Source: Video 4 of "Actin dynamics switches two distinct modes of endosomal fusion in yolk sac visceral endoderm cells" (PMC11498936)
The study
The authors film individual late endosomes in visceral endoderm cells of whole embryonic day 8.5 mouse embryos. These cells have unusually large endocytic vesicles. The study asks how late endosomes fuse with each other and with lysosomes, and what actin does in this, using drugs, tagged proteins and modelling.

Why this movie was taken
It is part of the drug tests. The embryo was pretreated for 5 min with 1 µM cytochalasin D, a cell-permeable inhibitor of actin polymerization; the drug was kept in the medium during imaging. Green is Alexa Fluor 488-transferrin, taken up by endocytosis (the methods give a 5 min pulse), so it reports vesicle contents, not membrane or actin. Single confocal view; the labelled vesicles are late endosomes. White arrows mark two of them at the start. No clock is printed; the methods give 40 images at 5 or 10 s intervals, without saying which applies here. Scale bar 3 µm. The white vertical strip at the left is not explained.

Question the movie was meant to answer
When actin polymerization is inhibited, how do neighbouring late endosomes behave over time, in shape, size and contact with each other?

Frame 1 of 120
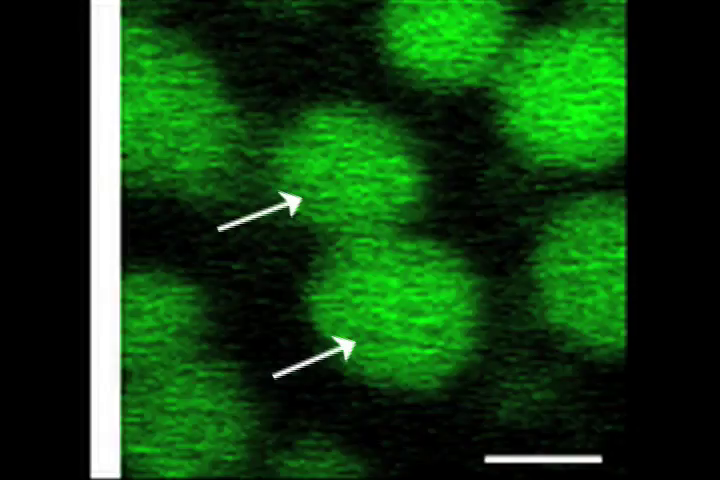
The visceral endoderm feeds the early mouse embryo by taking up maternal proteins at its apical surface and passing them through endosomes to large apical vacuoles and lysosomes for digestion (PMC6629654). Its late endosomes are exceptionally large: the two arrowed ones measure roughly 3.7 and 4.2 µm across, so individual fusions can be followed in the living cell. In other cells, Rab7 and the HOPS complex tether such compartments and SNAREs merge their membranes, while actin assembled on endosomes can help move, hold or deform them. Cytochalasin D caps the growing ends of filaments, so this experiment asks which of those steps still proceed when actin polymerization is inhibited.

The drug has already had at least 5 min to act, yet the endosomes are still rounded and filled with transferrin, so this lumenal cargo was delivered and retained. The arrowed pair is closely apposed, with a narrow, dimmer waist between two otherwise similarly bright lumens. That probably means they are docked, but because the membrane is unlabelled, a single optical section cannot tell tight contact from partial overlap in depth or an already open neck. Neighbouring endosomes differ in brightness, which suggests unequal cargo loads or different depths of section. Whether the pair merges, stays in contact or separates is what later frames must show.

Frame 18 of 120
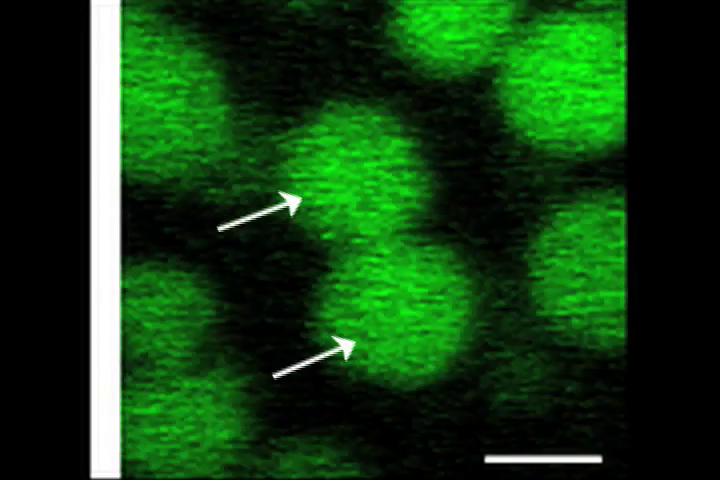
The arrowed late endosomes remain in contact without collapsing into one body: both stay rounded and the waist between them neither widens nor disappears. This covers six image intervals, 30 to 60 s. One slow change may already be under way, because the larger endosome slims slightly, from about 4.2 to 4.0 µm. Its partner, at about 3.7 to 3.9 µm, varies too much to show whether it gains. If the loss is real, contents may be leaving through a small pore, although a slight change in depth would look similar.

Long contact is not by itself a drug effect: in the study's untreated recording one pair touches for about 28 images before merging. Tethers that do not need continuous actin polymerization, or simple crowding, could hold such a pair. The difference to watch for is what follows, because untreated pairs that merge open a wide neck within about one image. The persistent waist here rules out that kind of rapid completion so far. It cannot exclude a small or stalled pore, because two similarly loaded lumens would show little transferrin exchange.

Transferrin remains inside the endosomes with no sustained loss, so they appear intact under the drug. Their slight shifts are too small to establish directed transport.

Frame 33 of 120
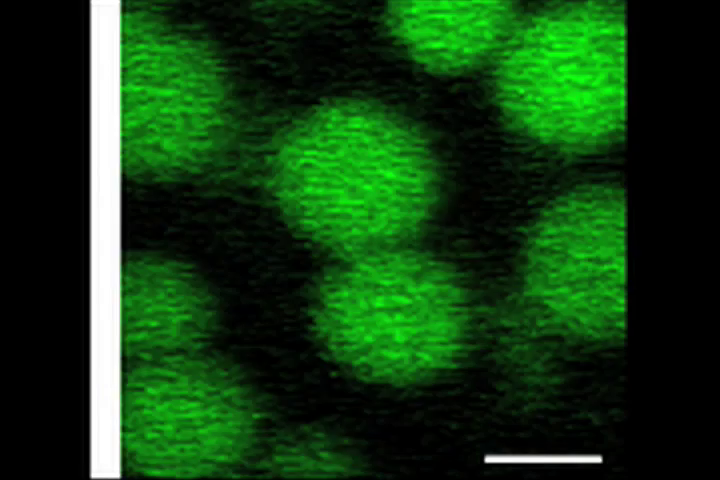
The arrowed late endosomes exchange size rank: the one that was larger has shrunk from about 4.0 to 3.7 µm while its partner has grown from about 3.9 to 4.1 µm, and they pass through equal size early in this interval. They still touch without rounding up into one body, and the waist has not opened. Contact has now outlasted 11 image intervals, 55 to 110 s, in cytochalasin D.

The shrinkage continues the weak earlier trend and now exceeds the scatter between images: about 13 µm³ has gone from one endosome since the start, and its partner has gained a broadly similar amount. Slow passage of membrane and contents through a narrow neck would do this, although a gradual tilt or depth shift of the pair is not yet excluded, and similar transferrin levels on both sides cannot reveal mixing. If it is transfer, it began from the larger body. Greater curvature pressure at equal membrane tension would push contents the other way, so the emptying endosome probably started with higher membrane tension. Continued growth of one at the other's expense would support transfer; stable sizes would favour docking without an effective opening.

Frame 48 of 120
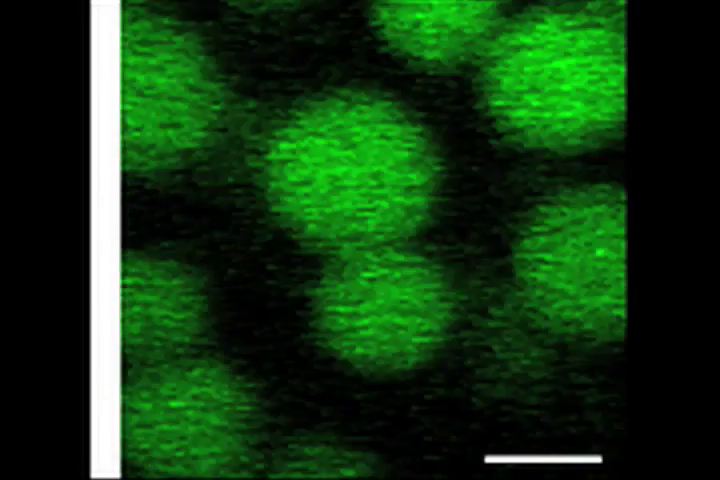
The two touching late endosomes are becoming more unequal. Since the last note, the receiving one has broadened from about 4.1 to 4.3 µm while its partner has narrowed from about 3.7 to 3.5 µm. Both stay rounded, and the waist remains narrow but transferrin-positive. This continues the earlier trend and makes slow transfer through a narrow neck more plausible than stable docking. The emptying endosome is now clearly the smaller, so if the neck is open and membrane tension is similar on both sides, its tighter curvature would now help push contents into the larger one, and membrane would have to follow. That cannot have started the flow, since the emptying body was at first the larger.

Treated as spheres, the gain and loss are of similar size, as transfer predicts, though the measurement error is large. The smaller endosome also looks slightly dimmer, so its movement out of the focal plane could explain part of its shrinkage. Any such fusion is proceeding gradually, without the waist widening, despite cytochalasin D. Untreated pairs in the same study instead open broadly within about one image.

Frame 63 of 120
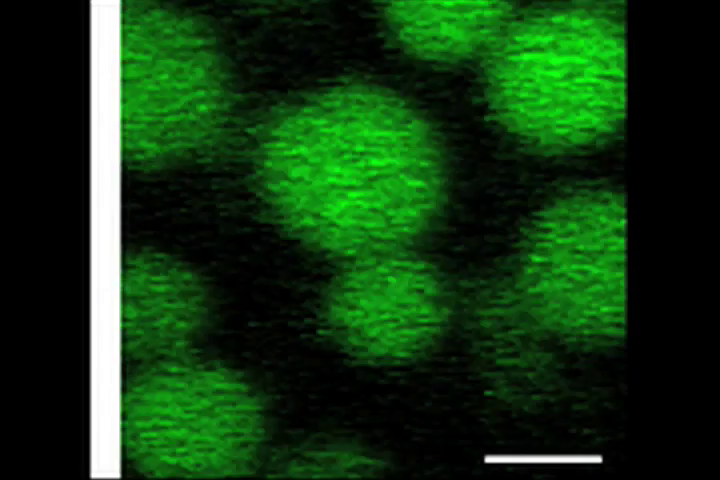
The smaller late endosome is now very probably emptying into its larger neighbour through a narrow neck, a slow fusion under way despite cytochalasin D. Over roughly five acquired images (25 to 50 s), it has shrunk from about 3.5 to 3.0 µm while the larger one has grown from about 4.3 to 4.6 µm. Treated as spheres, loss and gain are each about 8 to 9 µm³. The smaller endosome has dimmed a little further, to about four-fifths of its neighbour's brightness, and some surrounding endosomes dim too, so focal drift may contribute. Drift alone would not make the larger one grow by what the smaller one loses, with their combined volume unchanged.

The volume passed is close to that of earlier intervals, about 5 to 8 µm³ each, so there is no clear acceleration even though the diameter falls faster as the body gets smaller. The waist stays narrow and both bodies stay rounded, so something probably restrains neck expansion. Adding one sphere's contents to another leaves surplus membrane, which the larger endosome must absorb or remove; the lumenal label cannot show where it goes.

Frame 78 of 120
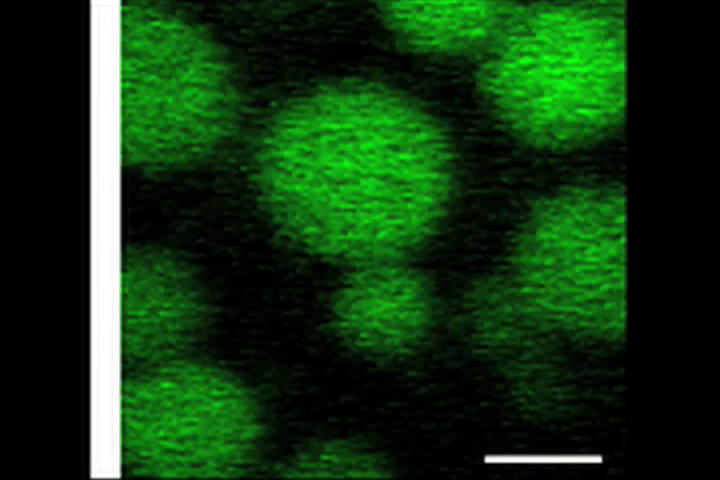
The smaller late endosome keeps draining into its larger neighbour: it has shrunk from about 3.0 to 2.4 µm across, while the larger has grown from about 4.6 to 4.8 µm. Treated as spheres, loss and gain are each roughly 6 to 10 µm³, within measurement error of each other. The two bodies have not collapsed into one, even with actin polymerization inhibited. Their waist still carries transferrin but now looks clearly thinner, about 1.3 instead of 2.3 µm. Their centres have stayed about as far apart while the smaller body shrank, so a short neck is emerging between them; much of the earlier waist was probably blur from two closely apposed surfaces.

The smaller endosome stays round as it empties rather than becoming slack, which suggests its membrane moves through the neck along with its contents, keeping it under tension. The volume lost per interval is similar to before. Rising pressure in a shrinking sphere should speed flow through a fixed neck, so the neck may be resisting flow more, or membrane movement may set the pace; focus and sizing errors could also hide an acceleration.

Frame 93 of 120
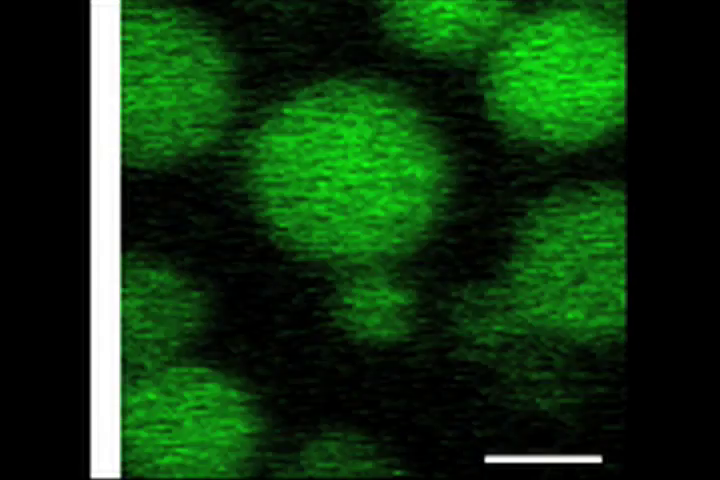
The smaller late endosome continues to empty, now down from about 2.4 to 1.9 or 2.0 µm across, still joined to its partner by a transferrin-positive neck that has thinned further, from about 1.3 to 0.8 µm in apparent width. Their facing surfaces now stand about 0.5 µm apart, bridged by this neck. Most of the emptying body's original volume has gone without the pair collapsing into one body, so transfer persists with actin polymerization inhibited. The larger endosome stays round at about 4.9 µm: the roughly 4 µm³ lost by its partner would widen it by only about 0.1 µm, too little to measure.

The loss per interval has fallen from about 8 to 6–7 to 4 µm³, so transfer appears to be slowing. If similar tension drove fluid through an unchanging neck, the smaller endosome should empty faster, so the neck is probably narrowing or membrane passage is lagging. A neck this close to the optical blur cannot decide between them. The remnant also looks dimmer, probably because it now fills less of the optical section's depth, though some focal drift remains possible; this need not mean its transferrin is more dilute.

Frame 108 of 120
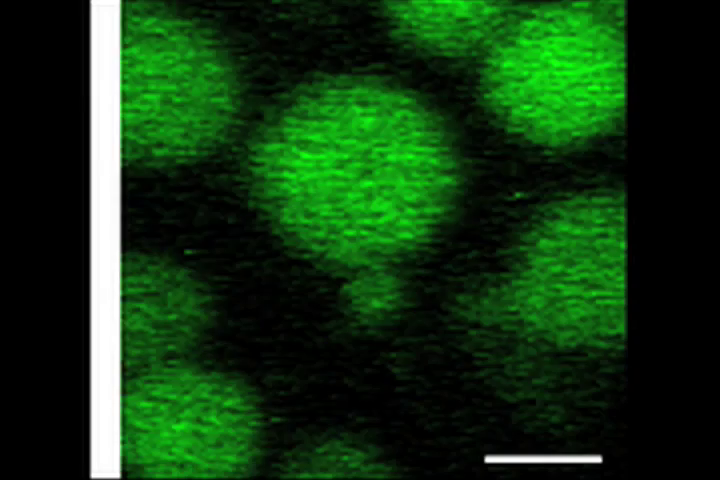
The smaller late endosome is now nearly absorbed: it has shrunk from about 1.9 or 2.0 to 1.5 µm across and has drawn in toward its neighbour's surface, their centres now roughly 3.5 instead of 3.9 µm apart. A thin transferrin-positive bridge was distinct early in the interval and then fainter, about half as bright as the remnant. The remnant has since drawn in and is still joined, so there is no sign that it pinched off. The larger endosome stays round at about 5 µm.

The volume lost has fallen again, to about 2 µm³, but the remnant's diameter drops by a fairly even 0.4 to 0.6 µm per interval, and its surface loss has varied only about twofold, 5 to 10 µm² per interval, since the start. Membrane passage through the neck may therefore set the pace, without requiring the narrowing neck I proposed, though a neck this small cannot be measured well here. The remnant has dimmed further while neighbours have not, consistent with a body now partly filling the optical section. Transfer has continued throughout cytochalasin D exposure.

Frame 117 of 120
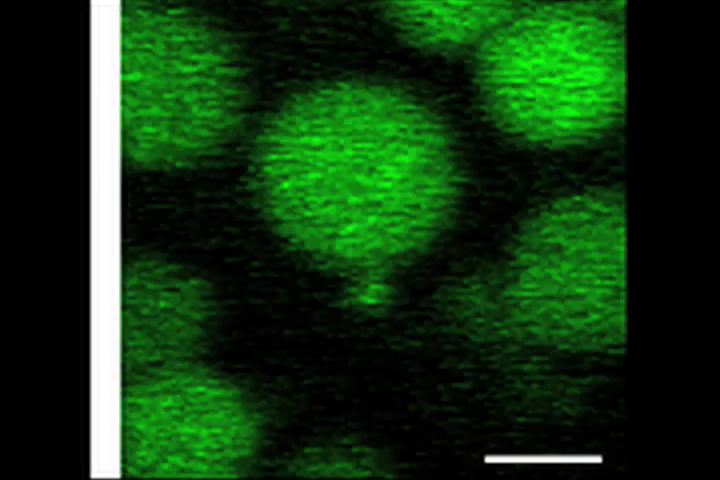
The smaller late endosome is in the last stage of absorption: only a knob about 1 µm across remains, down from 1.5 µm, joined to its neighbour by a short transferrin-positive stalk. It draws in over roughly three images (15 to 30 s) while the larger endosome stays round at about 5 µm, and neither a sudden collapse nor pinching off is visible. The diameter falls at least as fast as before, which is compatible with membrane passage setting the pace, though the knob is now too close to the optical blur to size well. It is no dimmer despite shrinking, so partial filling of the optical section probably does not fully explain its earlier dimming; focus may have contributed.

The endosome that emptied began as the larger of the two, so size alone did not choose the direction; a difference in membrane tension may have decided it. Gradual absorption therefore proceeds in cytochalasin D and probably does not need ongoing actin polymerization, although pre-existing filaments could persist. Its course differs from the clear mergers in the study's untreated recording, where the neck opens nearly as wide as the smaller endosome within about one image. That contrast suggests, from few events, that actin may favour rapid opening.

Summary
Visceral endoderm cells digest maternal proteins taken up by endocytosis, and their late endosomes pool contents by fusing. Here two touching, transferrin-filled endosomes became one large body plus a small remnant while actin polymerization was inhibited. The 40 images are spread evenly, so times at 5 or 10 s intervals are as follows. At the start the arrowed endosomes were about 3.7 and 4.2 µm across. The larger one shrank from the start; by 55–110 s (frame 33) it was already the smaller, and by 105–210 s (frame 63) it was 3.0 µm. By 155–310 s (frame 93) it was 1.9–2.0 µm, and by 195–390 s (frame 117) a knob of about 1 µm on a body of about 5 µm. Treated as spheres, their combined volume stayed near 60–70 µm³, so one endosome very probably emptied into its partner through a narrow neck, rather than leaking or leaving focus. The neck never widened; from frame 63 its apparent width fell from about 2.3 to below 1 µm as a short bridge emerged. Both bodies stayed rounded.

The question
Under cytochalasin D, this pair stayed in contact and exchanged size rank: the initially larger endosome shrank as a round body while the other enlarged and absorbed it. I saw neither sudden collapse into one body nor separation. Frames 33 and 63 show the size shift, and frames 93 and 117 the shrinking remnant on its transferrin-positive connection. The movie answers the descriptive question clearly for one pair, although absorption is not quite complete in frame 117. In the study's untreated recording, five clear mergers instead deform broadly; one neck opened from about 1.5 to 4 µm, as wide as the smaller endosome, within one image, and that pair was round after about eight. The contrast suggests that actin favours rapid neck opening, while gradual absorption can proceed with its polymerization inhibited. This is not a fixed outcome: in another cytochalasin D recording, listed at 0.1 µM, one pair merged broadly. Event counts and a measure of remaining filaments would be needed to say how often the drug changes the form of fusion.

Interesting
1. The endosome that emptied was the larger at first, and it shrank from the earliest images. Higher pressure in a smaller body at equal tension cannot explain that start; the emptying endosome may have had higher membrane tension. Confidence is moderate for the sizes and low for the cause, because this is a single section. In chromaffin cells, actin supplies the membrane tension that absorbs fused vesicles, and cytochalasin D blocks their shrinkage (PMC5013665), so the source of tension may differ here. Fast three-dimensional imaging with a membrane-tension probe could test it.

2. Volume is conserved, but the spheres' combined surface falls from about 100 to 83 µm². Surplus membrane may enter lumenal vesicles, folds or tubules. The geometric loss is moderately certain; the destination is unknown. A membrane label and electron microscopy during absorption could locate it.

3. The emptying endosome's surface fell at a roughly steady 5–10 µm² per 15 frames, whereas pressure-driven flow through a fixed neck should accelerate. Membrane passage may therefore set the pace, or the neck may narrow. Confidence is low to moderate. Bleaching transferrin in one endosome would test lumenal exchange, and a membrane dye with high-resolution imaging would show neck width and membrane flow.

